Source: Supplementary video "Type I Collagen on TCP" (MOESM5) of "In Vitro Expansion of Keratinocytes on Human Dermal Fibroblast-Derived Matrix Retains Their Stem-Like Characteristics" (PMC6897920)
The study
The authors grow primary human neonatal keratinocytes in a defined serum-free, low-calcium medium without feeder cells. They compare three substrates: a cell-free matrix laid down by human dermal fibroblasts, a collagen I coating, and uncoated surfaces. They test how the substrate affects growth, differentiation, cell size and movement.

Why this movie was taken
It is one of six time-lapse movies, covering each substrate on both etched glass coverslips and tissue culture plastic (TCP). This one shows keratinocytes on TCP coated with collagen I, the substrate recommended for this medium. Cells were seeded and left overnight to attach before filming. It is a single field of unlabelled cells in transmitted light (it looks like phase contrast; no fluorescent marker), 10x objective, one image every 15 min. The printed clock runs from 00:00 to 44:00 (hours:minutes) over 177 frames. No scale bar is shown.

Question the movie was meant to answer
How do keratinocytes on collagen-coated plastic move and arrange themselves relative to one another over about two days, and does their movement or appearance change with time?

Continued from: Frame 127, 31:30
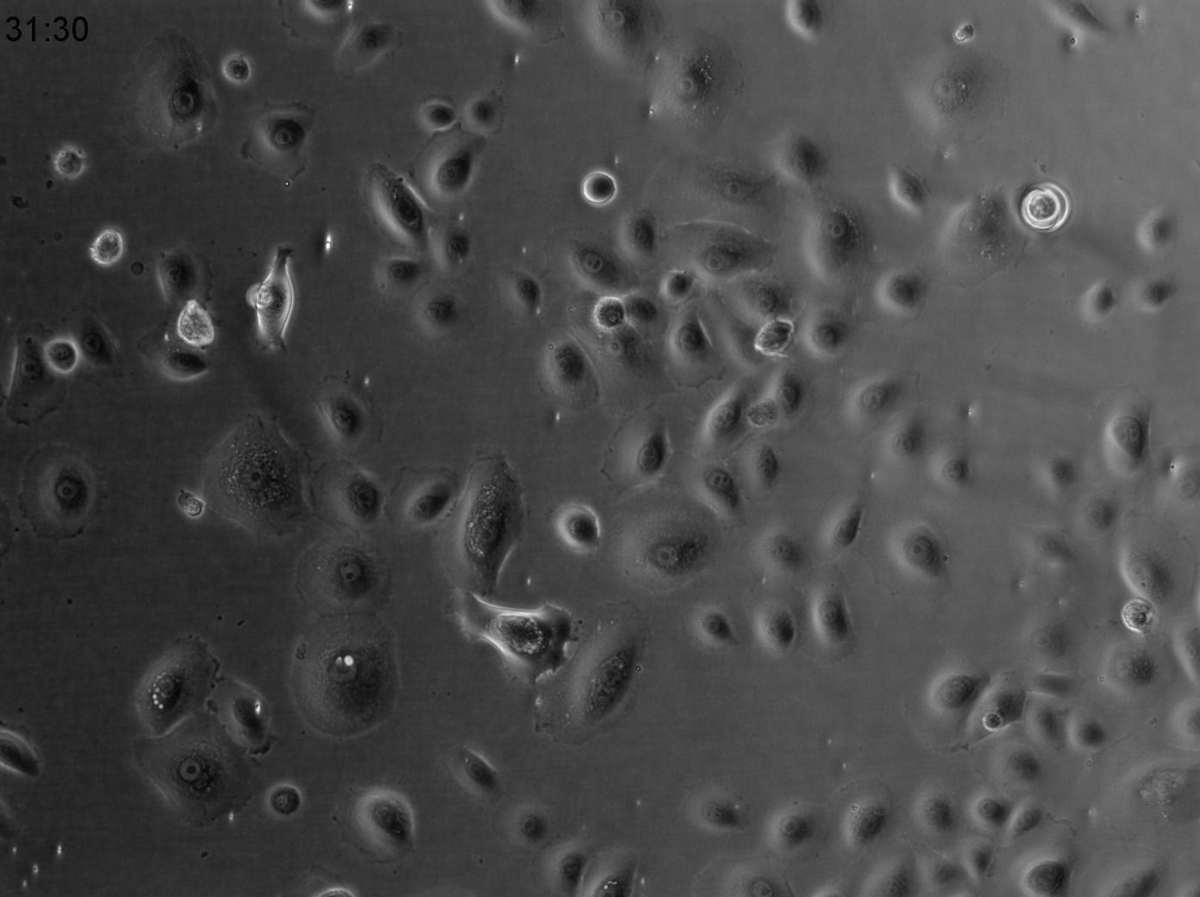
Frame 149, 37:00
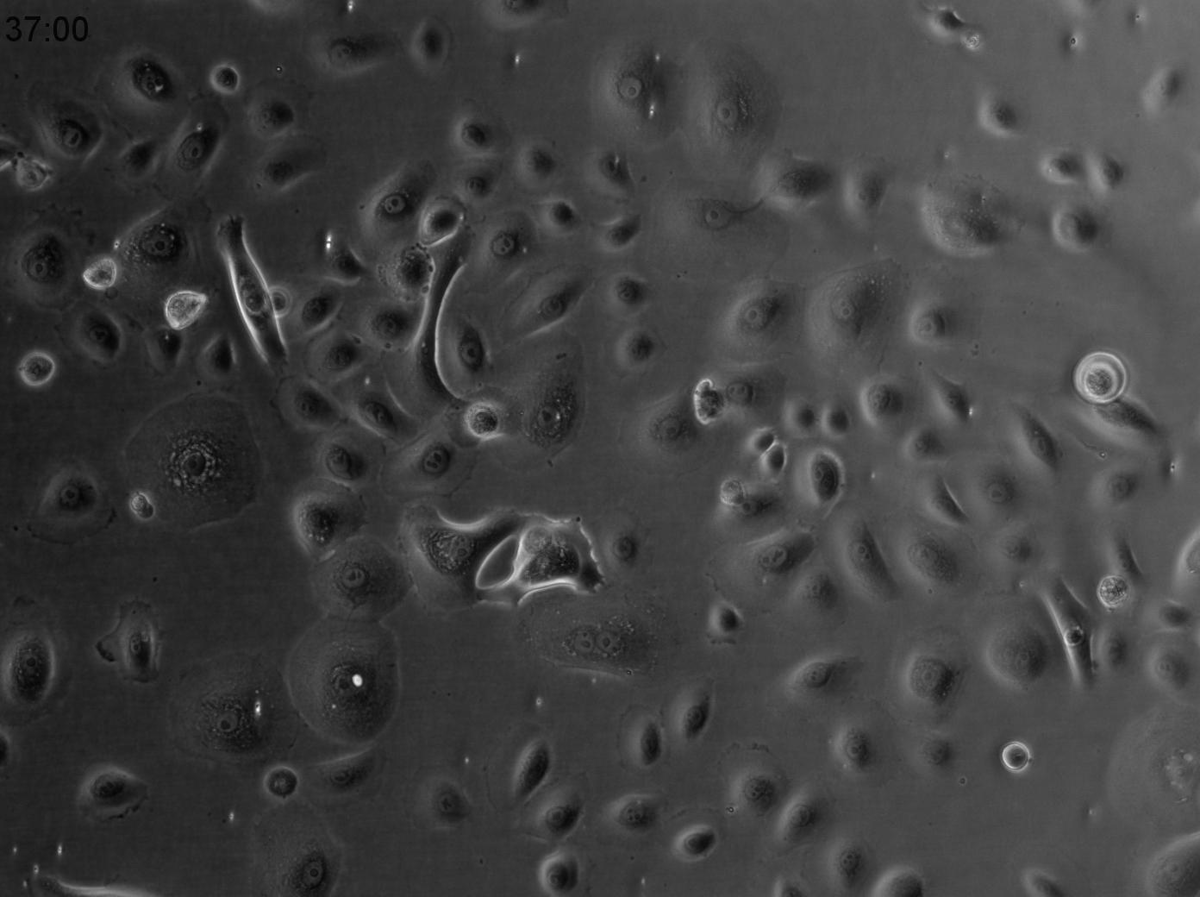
The contracted flat keratinocyte proves to be alive, weakening the early damage I suggested: it stays phase-bright but puts out a ruffled margin by 35:15. A rounded neighbour flattens by 32:30 without visibly dividing, then touches it; by 34:15 a small rounded outline with its own nucleus lies over or within the larger cell. Overlap seems likelier than engulfment, which this view cannot exclude. By 37:00 the contracted cell and a granular broad cell meet around a lens-shaped space. Nearby, a broad cell with two nuclei turns across its former axis, so it is still motile. The largest flat cell has spread again around a dense ring of perinuclear granules, so the granules outlast its contraction.

The spindle shortens until 33:15, then stretches into a long strip, its sphere still attached. Another cell draws out into a thin crescent beside a second sphere, which shifts with it, probably under traction.

Division continues: among the upper cells one rounds by 33:45, cleaves by 34:15, and its daughters bleb around their margins while flattening by 35:15. A compact cell that is round at 33:30 yields two attached cells by 34:30. Compact cells keep the faster crawling regained after 27:30 and now populate the upper left, but gaps remain and no sheet forms.

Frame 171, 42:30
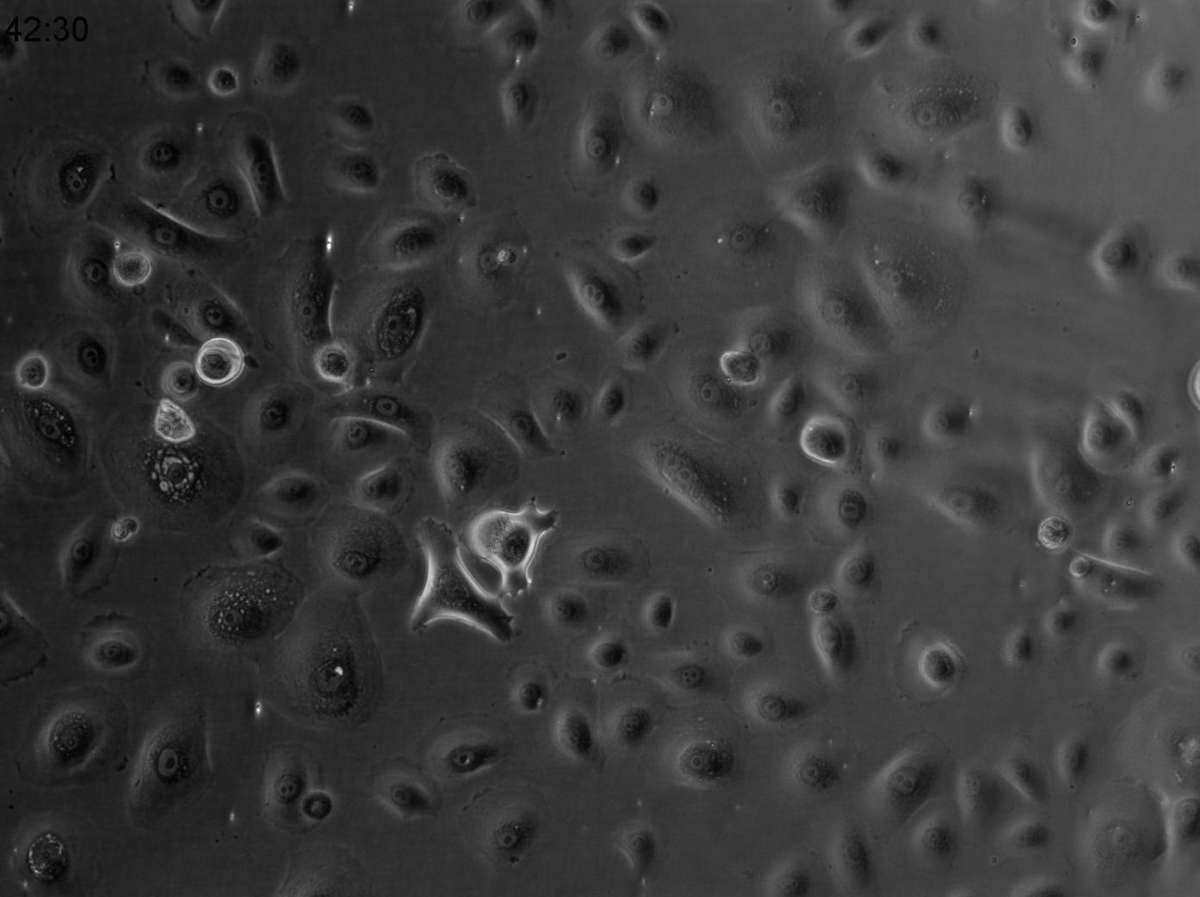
The broad keratinocytes stay contractile and motile rather than settling. The spindle is still stretched at 37:15 but gone at 37:30, with a large phase-bright oval close to one end of where it lay, so it probably collapsed and rounded within 15 minutes. That sphere persists to 42:30, outlasting the mitoses seen here, so detachment or death is likelier than division. The formerly branched cell, round since 28:45, drifts to the right edge still spherical after about 14 hours, which makes delayed mitosis very unlikely. The thin crescent instead re-spreads by 38:45 into an angular, many-pointed cell, then elongates again.

The cells around the lens-shaped space part by 38:00 and meet again by 38:45. The granular one then narrows to a strip and, like its partner, ends angular with concave edges, as expected when actomyosin tension pulls membrane between a few strong adhesions. The two-nucleus cell crawls steadily past them by about its own length, so two nuclei need not stop migration.

The second sphere shifts as different live cells touch it, supporting passive transport. A touching bright pair near the right edge at 38:00 is gone by 38:45, and a cell in the middle rounds from 41:30, possibly for mitosis. Compact cells multiply and mix, still with gaps.

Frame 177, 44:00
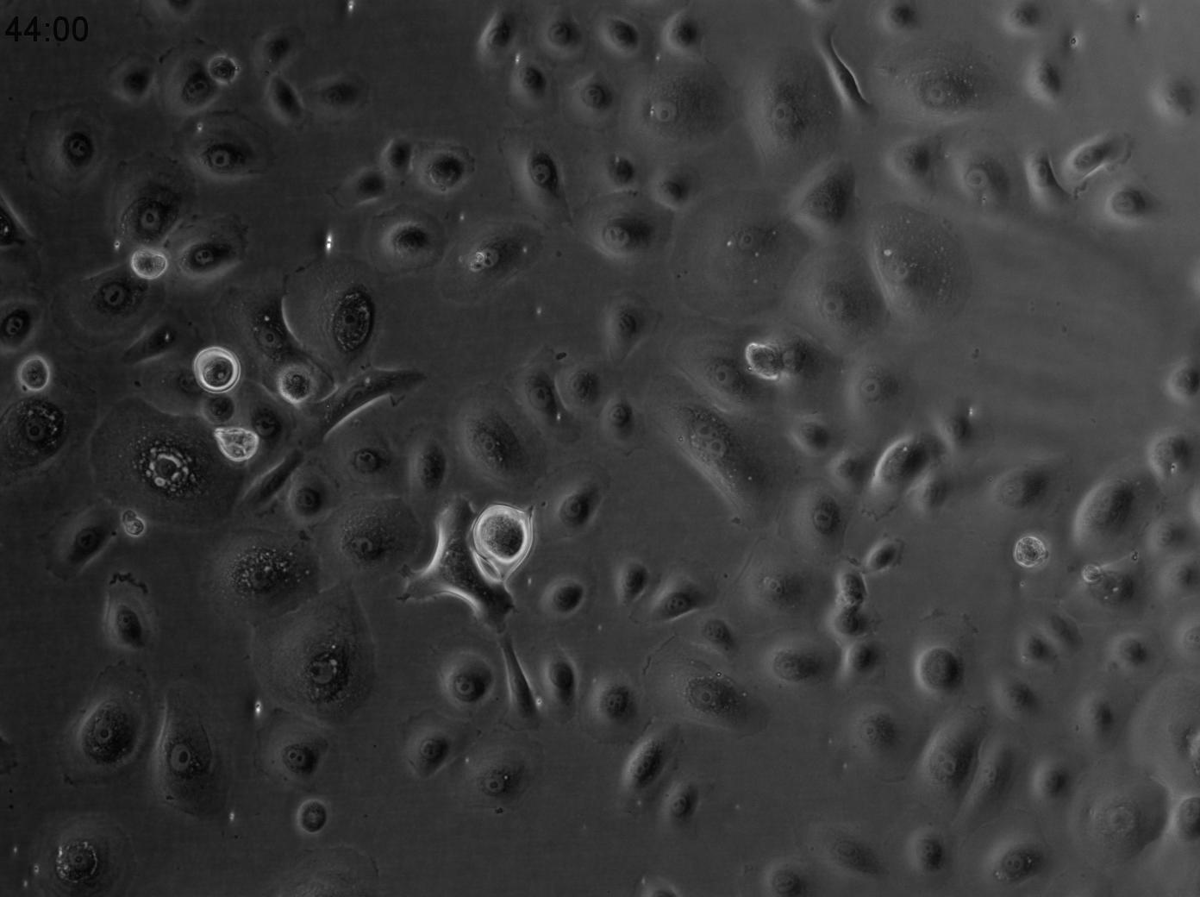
The compact keratinocytes are still proliferating quickly as filming ends. Two neighbours among the compact cells toward the right divide in turn: one is round at 42:45 and an irregular, probably blebbing pair by 43:00, when the second is round, and that cell splits by 43:15. Their four small daughters form a row and still touch at 44:00, so sisters do not always part at once. Two round cells in the upper left also give way to small pairs by about 43:30. Rounding to cleavage thus takes only about 15–30 minutes, as in the earlier divisions.

By contrast, a large rounded cell, probably the one I suspected of entering mitosis, re-flattens and crawls off without visibly dividing. The granular mass by the broad cell shifts again, probably dragged. One angular broad cell retracts its points and rounds by 44:00, its fate unknown, while its partner stays spread.

After two days, cells in the field have risen from roughly 85 to roughly 140 and still exchange neighbours around open collagen. In the last two and a half hours compact cells cover about a fifth less ground per 15 minutes than at 31:30–37:00, so movement is easing again, perhaps with crowding. No stable sheet forms. Weak cadherin adhesion in low calcium would allow this, but the companion collagen-coated glass field, in the study's same kind of low-calcium medium, packs into an almost continuous layer, so sparse density probably matters too.

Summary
Keratinocytes grip collagen probably through α2β1 integrin and crawl by actin-driven protrusion; in low calcium, weak cadherin adhesion would let contacts break. At 00:00 the culture was a sparse mix of compact, spindle and broad cells. By 05:30 compact cells had left their first groups, and through 44:00 they kept exchanging neighbours, with tight packing at 27:30 lost within 45 minutes. Their speed changed: steps were about 40% shorter at 11:00–27:00 than in the first hours, recovered by about a third after 27:30, then eased after 41:30. From the first frames cells rounded, cleaved 15–30 minutes later and re-attached as pairs. Sisters sometimes parted quickly and sometimes still touched at the end. Flattening spread by 16:30, but broad cells still crawled and swapped partners. From 28:15 several contracted and turned granular, probably as actomyosin tension overcame peripheral adhesion; some re-spread, while others rounded, one staying round about 14 hours. Persistent round or granular bodies, probably dead, were shifted by live cells. By 44:00 cells had risen from roughly 85 to roughly 140, with gaps of open collagen.

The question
The movie answers this partly. On collagen-coated plastic, keratinocytes move mainly as individuals: they meet, slide past and part, forming loose temporary groups but no stable sheet. Frames 00:00, 11:00 and 27:30 show the rearrangement, and 44:00 shows gaps despite higher numbers. Movement does change with time: fast, then slow, fast again from about 27:30, then easing. The quickening at about 27:30 also appears in the uncoated and fibroblast-matrix plastic movies but not on collagen-coated glass, so it probably reflects a shared event on the plastic rather than collagen. Appearance changes too: broad cells become prominent by 11:00–27:30, several contract from 28:15, and many are granular from about 30:00, while small compact cells persist. On collagen-coated glass, denser cells pack into an almost continuous layer, so the open arrangement here is not fixed by collagen or low calcium alone. One field without markers cannot establish differentiation, identify what drives movement, or show that collagen causes this behaviour.

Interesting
First, compact cells quicken and flat cells contract almost together at 27:15–31:15. A medium change, warming or another disturbance could activate both Rac-driven protrusion and Rho-driven contraction. The timing is clear, its cause unknown. Logging temperature, pH and feeding, then repeating the suspected change with live actin and paxillin imaging and a ROCK inhibitor, would test it. Some contracted cells re-spread, which argues against simple terminal differentiation; involucrin staining afterwards would check.

Second, broad cells gather bright granules around the nucleus from about 28:45–31:15, and these stay and grow more conspicuous to 44:00, even after the largest cell re-spreads. They could be lysosomes, lipid or stress vacuoles, perhaps with senescence or differentiation. I am fairly sure of the granules, not their identity. LysoTracker, a lipid dye, β-galactosidase and involucrin could separate these.

Third, a cell with two nuclei, visible from about 23:00, migrates steadily to 42:30, and a large cell rounds and re-flattens near 44:00 without visible division. Failed cytokinesis or mitotic slippage might produce such large cells. In mouse skin and oral epithelium, losing the mitotic kinases Cdk1 or Plk1 gives polyploid cells that differentiate (PMC7370216), but the link here is speculative, and fusion is possible. A histone reporter with a membrane marker, imaged every few minutes, would reveal how they arise.

